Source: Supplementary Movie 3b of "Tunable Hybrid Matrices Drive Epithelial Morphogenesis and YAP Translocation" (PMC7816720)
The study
The authors culture MDCK cells (a dog kidney epithelial line) on or in hybrid gels of Matrigel (always 4.4 mg/mL) and a synthetic polyisocyanide (PIC) hydrogel. They vary the PIC concentration, which sets stiffness, and the density of the cell-adhesive peptide RGD on the PIC, and examine cell shape, polarity and mechanical signalling.

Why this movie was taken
It follows live cells seeded on top of an already set gel (2D culture), here most likely with 2 mg/mL PIC and 16 µM RGD; a companion movie uses a softer gel with 0.5 mg/mL PIC. No inhibitor is mentioned. The images are greyscale transmitted light in a single panel, with no fluorescent marker apparent. The printed clock runs from day 0, 0:00 to day 9, 21:00 over 235 frames, so about 1 h per frame. Scale bar 200 µm; field 0.85 x 0.63 mm.

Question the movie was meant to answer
How do MDCK cells seeded on this gel arrange themselves over time, and what multicellular form, if any, do they take?

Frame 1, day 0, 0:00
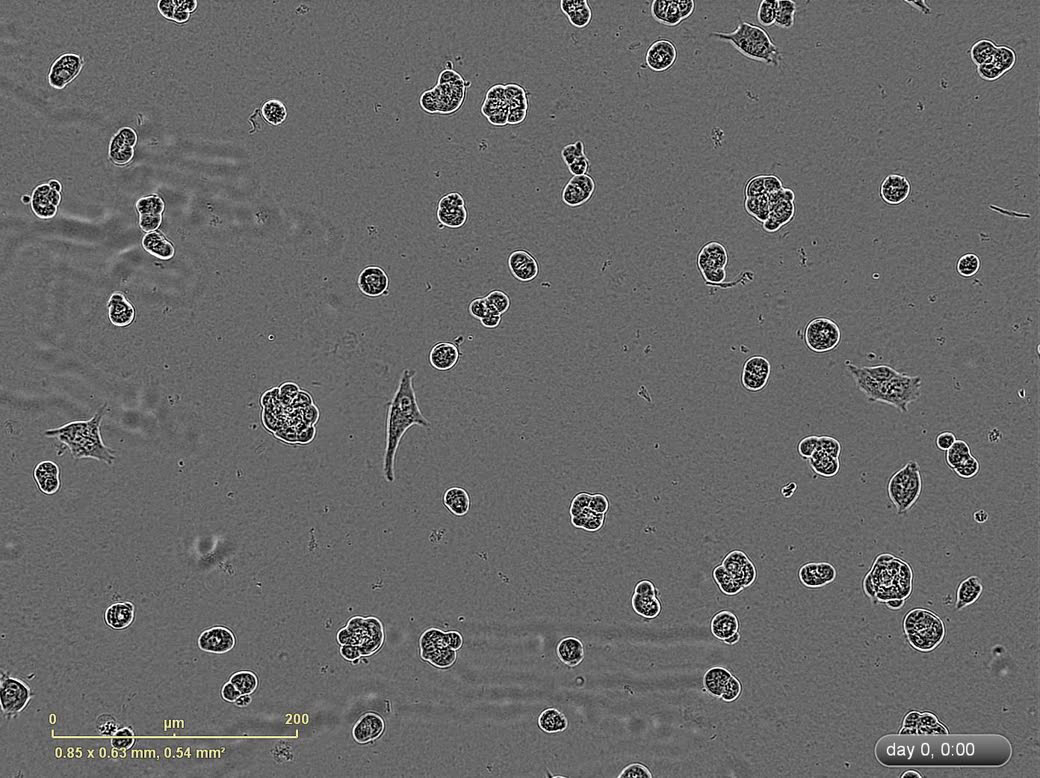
MDCK cells are kidney tubule epithelium, and here they sit on a gel that offers two kinds of foothold: laminin and collagen IV in the Matrigel, and RGD on the PIC fibres. Integrins grip these ligands while actomyosin pulls against them. A matrix that resists lets adhesions grow and cells flatten, whereas E-cadherin and cortical tension draw cells together into compact groups. In other settings MDCK cells form flat sheets on rigid supports and hollow, polarized cysts inside soft matrix. The experiment asks which form this gel favours when cells start on its surface, with their upper side facing medium.

At the start, cell-cell cohesion and cortical tension dominate over spreading. Most cells are round, bright-edged singles about 25 µm across, doublets, or lobed clusters up to roughly 50 µm wide, whose scalloped outlines show individual cells not yet smoothed into one surface. The clusters may be incompletely dissociated clumps or early aggregates; one frame cannot tell. A minority have already gained traction: one cell is drawn out into a spindle about 90 µm long, and a few others are flat with pointed protrusions. These probably found locally firmer or more adhesive spots. No sheet or lumen is evident yet.

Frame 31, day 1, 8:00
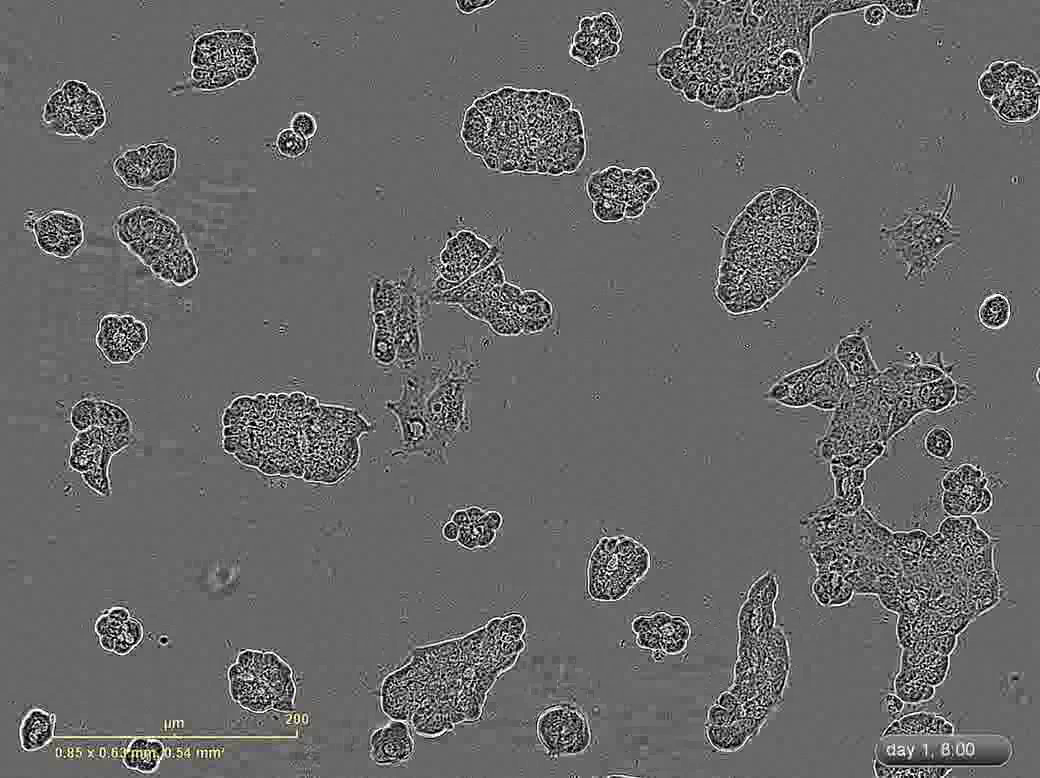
The cells are building colonies by proliferating and by fusing with neighbours, with cadherin junctions probably holding the daughters together. Isolated small groups enlarge almost in place into rosettes of several lobes, which points to division. Elsewhere two clusters touched within about 5 h, became one body by 10 h, and now form a compact island about 100 µm long. Its near-continuous rim suggests that edge cells share tension, perhaps through a contractile actomyosin belt.

Spreading is gaining ground, but unevenly. Beside the compact islands, groups with pointed protrusions have flattened and linked into an irregular, sheet-like network about 300 µm long, so integrin traction there is probably competing better with cohesion. The outlines cannot reveal how many layers the compact islands have, and no lumen is evident.

The first spindle cell rounded up within about 10 h, and flat cells later appeared near its position, which weakens my earlier suggestion of fixed firmer spots: spreading looks reversible.

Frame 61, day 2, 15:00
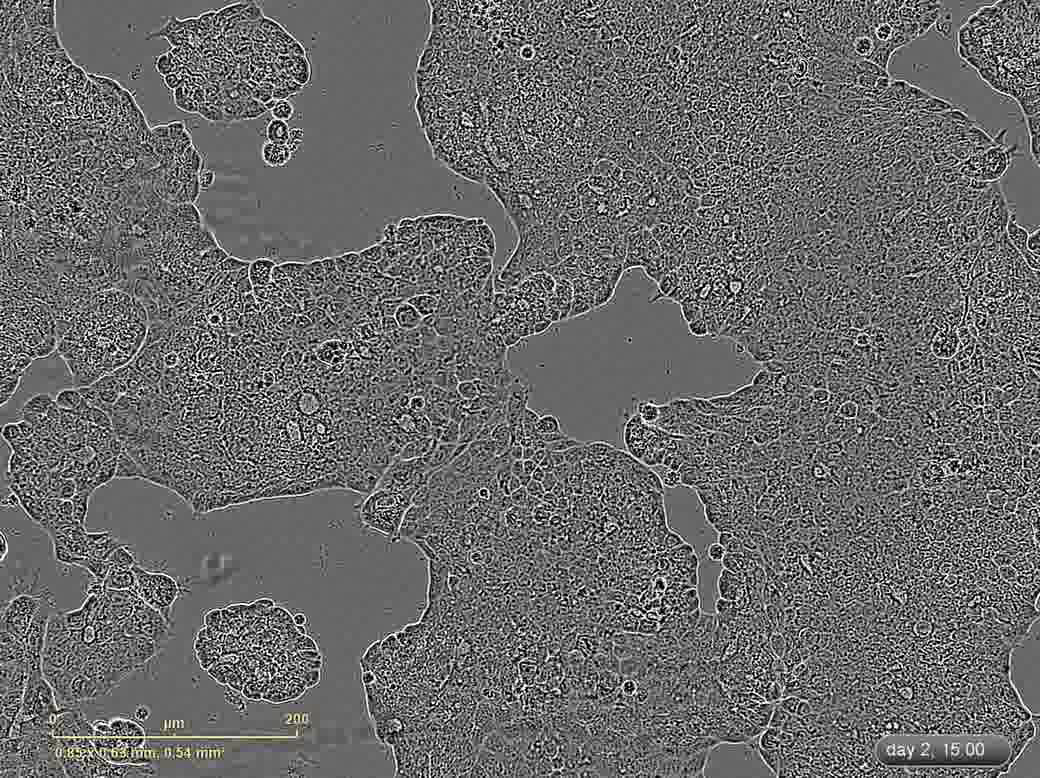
The cells are now assembling a nearly confluent epithelium: they cover roughly a quarter of the field at the start and about four fifths at the end. Islands enlarge first, then link in quick succession from about day 2, 0:00, including the compact ones. Compactness was therefore a passing stage here, not a separate fate from the spreading network.

Isolated islands widen from about 55 to 100 µm or more without joining a sheet, so division probably supplies much of the growth, with flattening and arrivals from outside the field adding to it. After contact, the bright rims between colonies largely disappear, as expected if cadherin junctions replace free edges. One round cluster, met by the advancing sheet, still keeps its outline within it, so merging is not instantaneous.

Gaps close behind smooth, often concave margins with few protrusions, which suggests collective advance under edge tension. The dense cobblestone interior suggests a sheet, but layering and lumens cannot be judged.

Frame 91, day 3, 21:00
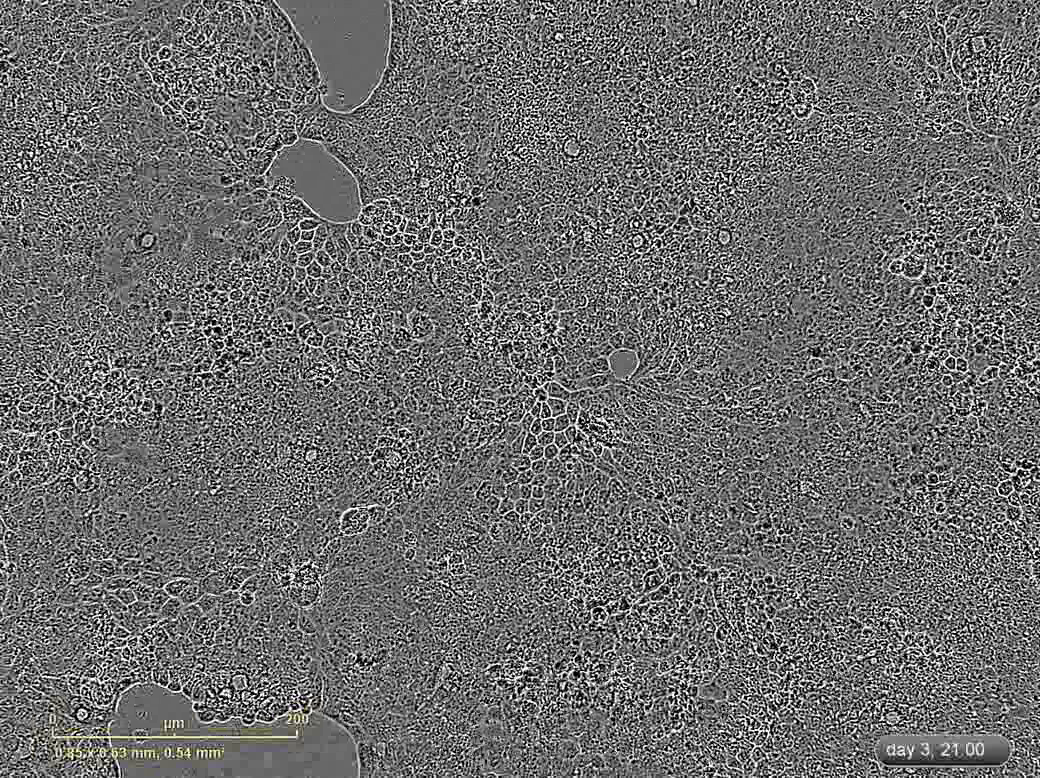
The epithelium reaches near-confluence, then closure slows sharply. The central gap rounds up as it narrows from about 210 to 35 µm by day 3, 6:00, but takes the next 15 h to reach roughly 20-25 µm. The gap at the lower edge loses its upper notch by about 10:00 and then barely changes, while the upper one is pinched in two by a bridge of cells at about 9:00-10:00. Rounding supports edge tension, perhaps from an actomyosin purse string; cells or folds radiating from the central gap suggest that surrounding tissue is being pulled too. Crowding, resistance from the stretched sheet, or gel deformation could explain the slowdown.

The remaining islands fuse within hours, and the round cluster that had kept its outline is absorbed, though rounded cells linger along some seams.

From about day 3, 10:00, sharply bordered polygonal cells appear beside the central gap, and by about 18:00 such patches have spread through the sheet. These cells are probably packing tighter and growing taller as junctions mature, although local buckling that shifts focus would look similar. No lumen is evident.

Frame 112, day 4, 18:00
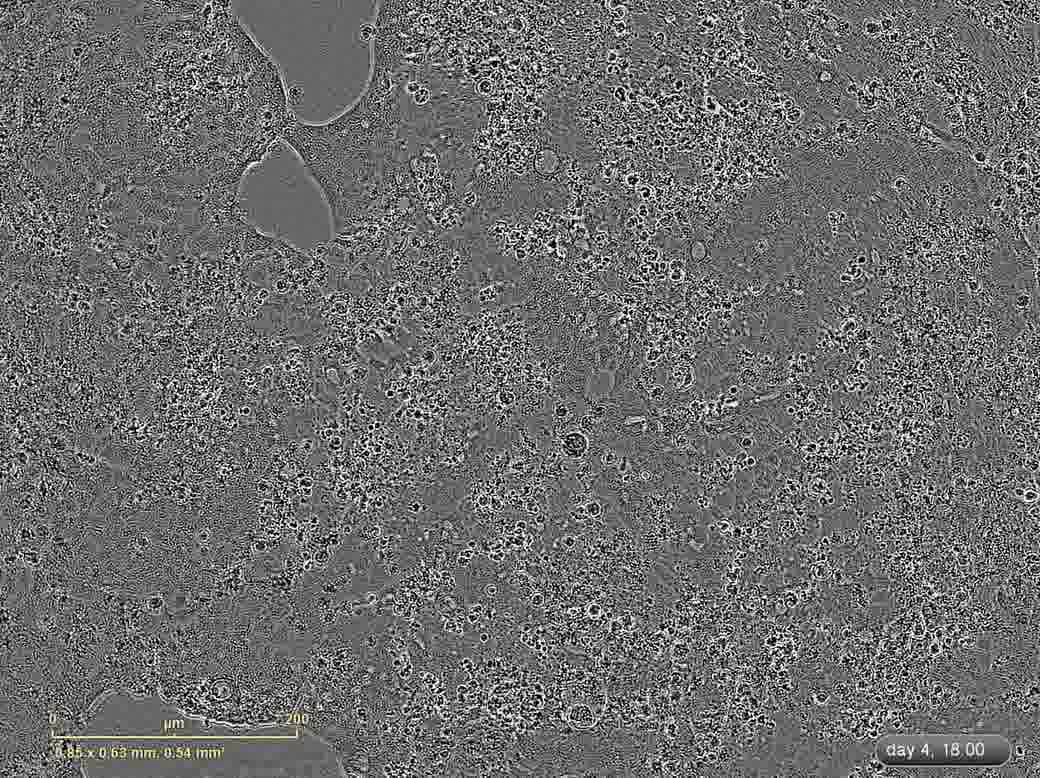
The epithelium stops closing its gaps and begins, slowly, to open them. The central gap narrows to about 16-18 µm by around day 4, 6:00-9:00, holds there until about 12:00, then widens again to roughly 20-25 µm by the end. The lower of the paired upper gaps follows a similar course: it stays near 2,200-2,500 µm² until about 12:00, then grows to about 3,300 µm² by 17:00. The upper one widens by 10-20 µm overall, and the cell bridge between them persists. Pull from the surrounding sheet is therefore probably starting to exceed purse-string closure and grip on the gel, although gel deformation could contribute.

Meanwhile the polygonal patches break up, largely by day 4, 11:00, and clusters of rounded bodies, mostly about 12-20 µm across, spread over the sheet. Crowded MDCK monolayers are known to extrude cells, so these could be cells squeezed out, dying or piling up; small cysts or domes are alternatives. One larger body, about 27 µm across, has a visible origin: a leaf-shaped cell group beside the central gap rounds up between about 7:00 and 9:00, so it is living or dying cells losing their spread shape. The polygons' short life weakens my suggestion of lasting junction maturation; buckling or transient packing fits better. Softer focus at the end hides cell borders, so the smoother areas need not be bare gel, and no lumen can be identified.

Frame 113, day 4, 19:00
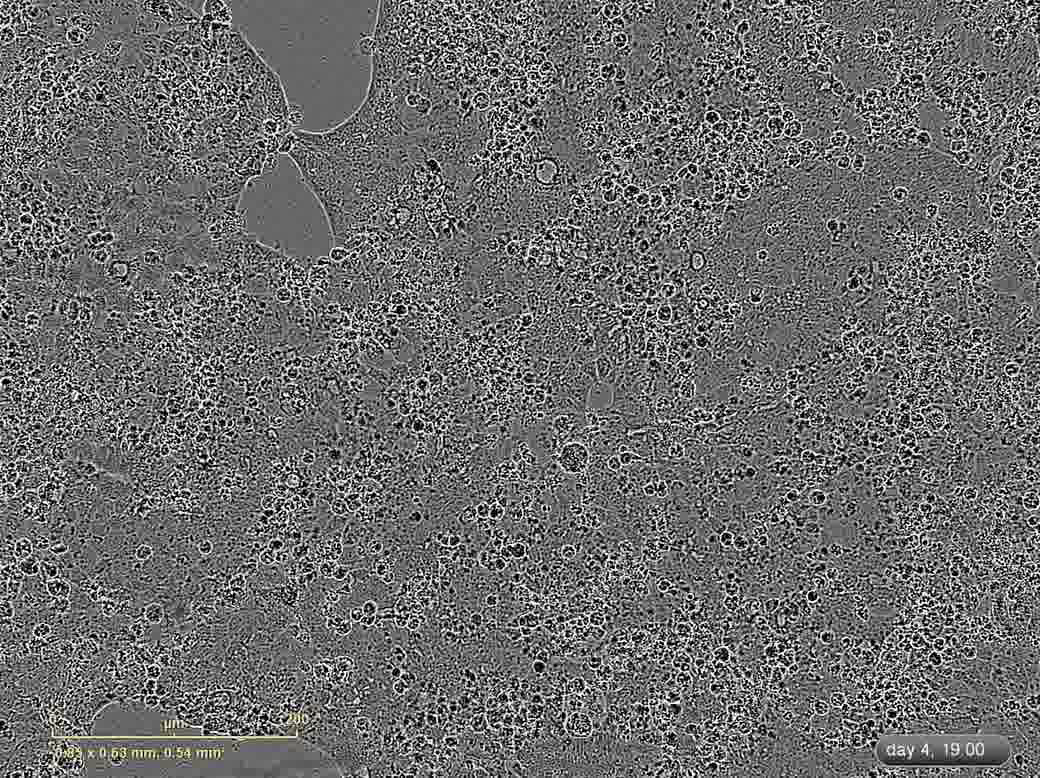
The epithelium barely changes in this hour. The rounded bodies look more numerous, but much of that comes from sharper focus: several crisp ones near the lower-edge gap were already there as blurred discs, in the same arrangement. A sudden burst of extrusion is therefore not needed to explain them, though a few new ones cannot be excluded.

Most traceable bodies keep their places relative to neighbours and the gaps, so they are probably attached to the sheet or wedged in its surface rather than drifting free. Their grainy interiors fit rounded or dying cells at least as well as fluid-filled cysts, and no lumen can be identified.

The upper gaps and their cell bridge persist without measurable change; one hour is too short to show whether the slow widening continues. The small smooth patch near the centre, about 25-30 µm across, has a distinct border again and is the central gap itself, still open.

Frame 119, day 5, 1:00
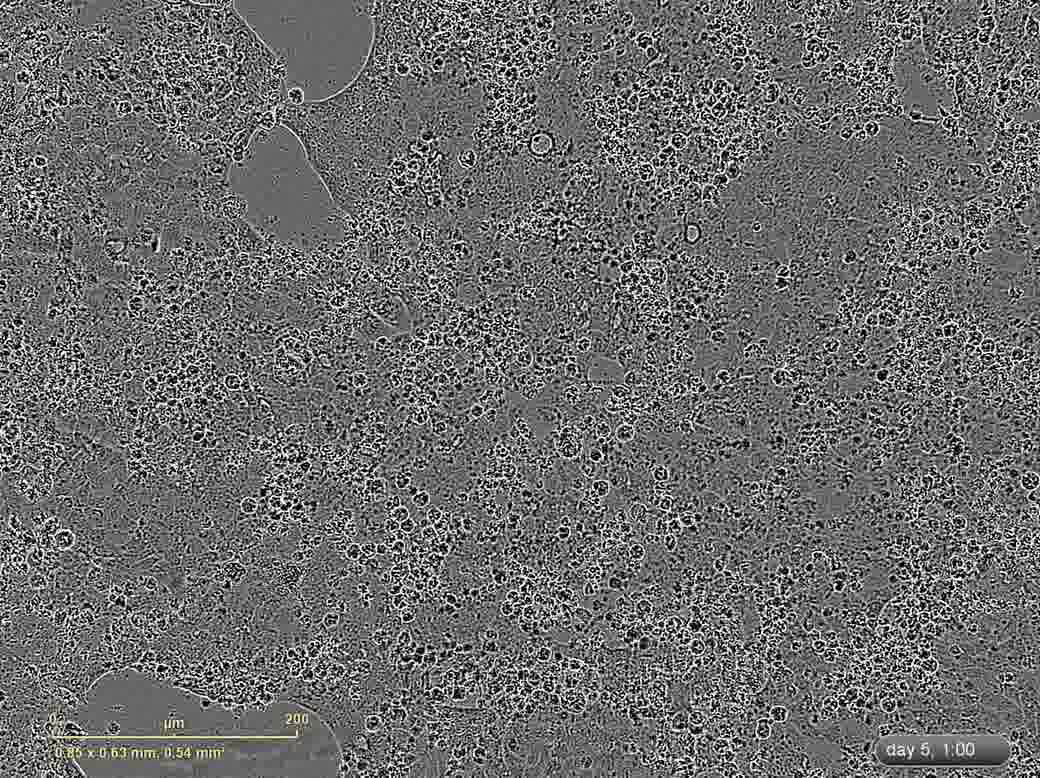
The epithelium is holding its overall form, but some openings are yielding locally rather than closing. The whole view shifts by about 25 µm, so I compare each gap with its neighbours. The lower of the paired upper gaps lengthens from about 85 to 100 µm and widens somewhat, while the cell bridge above it stays intact. Near the centre the old remnant does not shrink, and a second smooth area beside it opens gradually into a notch about 30-35 µm across. Tension in the surrounding sheet is probably beating purse-string closure there; cell loss or gel deformation could also contribute.

Rounded bodies remain dense and clustered, with some local rearrangement. The large grainy body persists but loses its crisp round outline as it shifts slightly, so it is more likely a cell aggregate or dying cells than a stable cyst. Two clear, bright-rimmed bodies above it keep their place and form, and could be small fluid-filled vesicles or cysts, but a polarized lumen cannot be confirmed.

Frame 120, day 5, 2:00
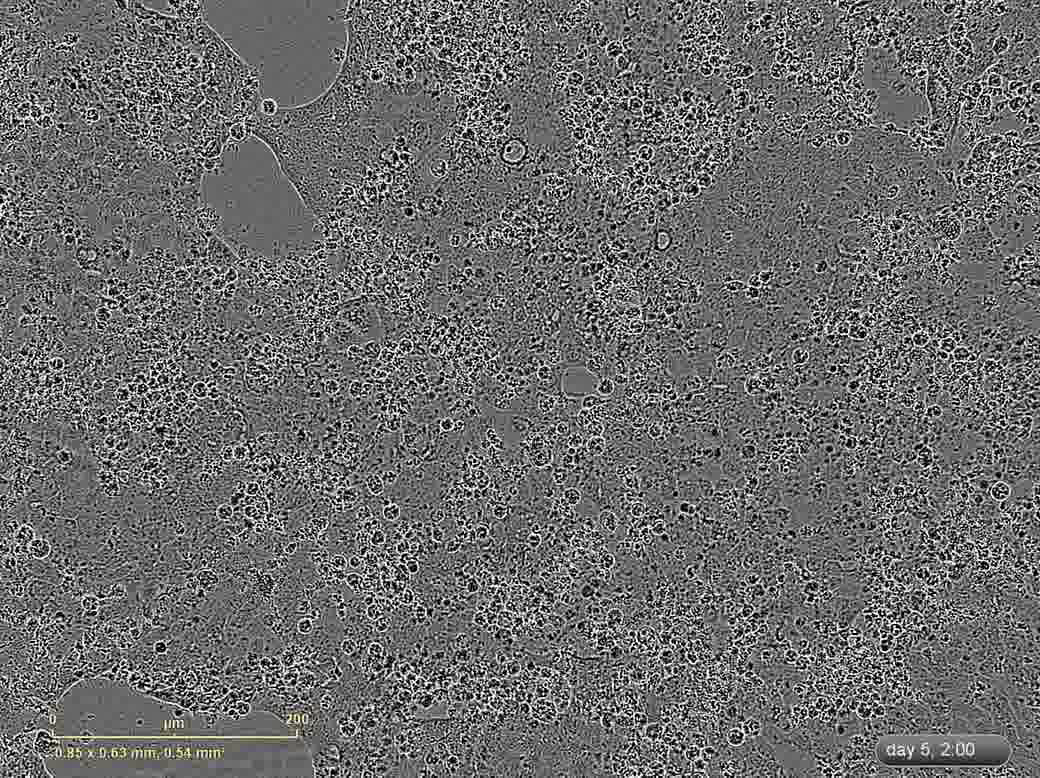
The epithelium holds its form for this hour, and its gaps behave individually. After allowing for another whole-view shift of about 25 µm, the paired upper gaps, their cell bridge and the lower gap look almost unchanged. That is not proof of balance: the lower of the paired gaps has grown from about 3,600 to 4,900 µm² since day 4, 19:00, so its edge is probably yielding slowly, by too little to stand out in one hour.

The central remnant stays about 30 µm across but becomes rounder and smoother-edged, with the rounded body beside it now touching its rim. This fits tension along its border, although sharper focus could contribute. The neighbouring notch looks narrower and less distinct, so its opening was not steady and tension winning over closure is less certain there. The gap near the upper right looks slightly larger and better bordered, possibly from local retraction or cells clearing off its margin.

The two clear, bright-rimmed bodies keep their form and positions relative to neighbours, so they are probably held by the sheet; a polarized lumen remains unproven. Rounded bodies stay dense, with no clear wave of loss.

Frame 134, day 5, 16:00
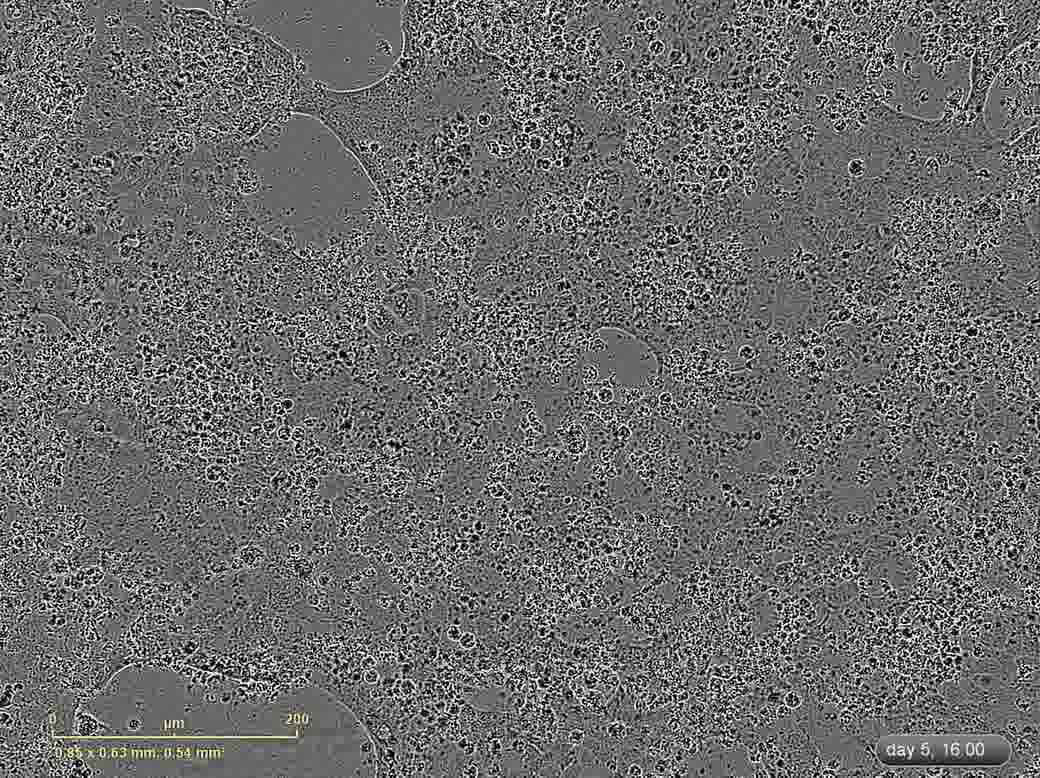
The epithelium is now retracting at several openings. The central remnant stays near 30 µm at first, turns angular by about 9:00, then opens steadily to roughly 60 by 50 µm. Its upper margin becomes a smooth arc while rounded bodies crowd the opposite side. The lower of the paired upper gaps continues its slow growth, from about 4,900 to 6,100 µm² (roughly 100 to 110 µm across), and the upper one widens from about 105 to 120 µm at a fixed level as its margin draws back, although the cell bridge between them survives.

Near the upper right, smooth concave edges appear within about 5 h, and two openings come to flank a narrow cell strand. That speed suggests weak or thinned tissue giving way under tension, perhaps as cell-cell or cell-gel attachments fail; cell death or a yielding gel could contribute.

The two clear bodies are no longer identifiable: the upper fades first and the lower lasts until about 11:00. Defocus could hide them, but my suggestion of stable cysts is weaker. Other rounded bodies remain dense, and no lumen is evident.

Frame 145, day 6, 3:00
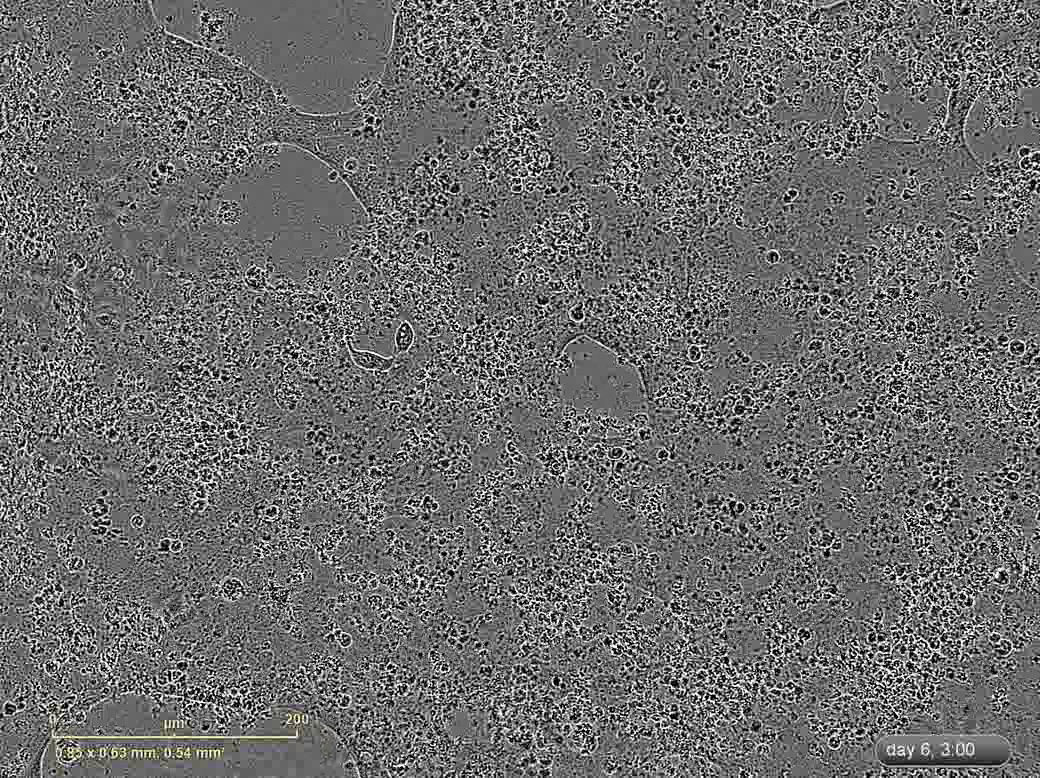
The epithelium keeps retracting locally, but it does not fail everywhere. The central opening grows from about 60 by 50 to 70 by 65 µm, mostly by day 5, 23:00, then slows. Its smooth upper arc becomes peaked, so pull is probably concentrating at a few points on the rim rather than being shared evenly.

Between this opening and the paired gaps, a faintly outlined grainy patch separates from about 23:00. A smooth space roughly 40-45 µm across is left between a crescent of cells and a bright-rimmed oval body about 30 µm long. Neighbouring cells have probably lost attachment and recoiled under their own tension, rounding up against a new small hole. A cyst opening or coming into focus could look similar, and no polarized lumen can be identified.

The paired gaps change little overall and their cell bridge survives, as does the narrow strand near the upper right. These surviving links suggest that cohesion still bears load there. Rounded bodies remain dense.

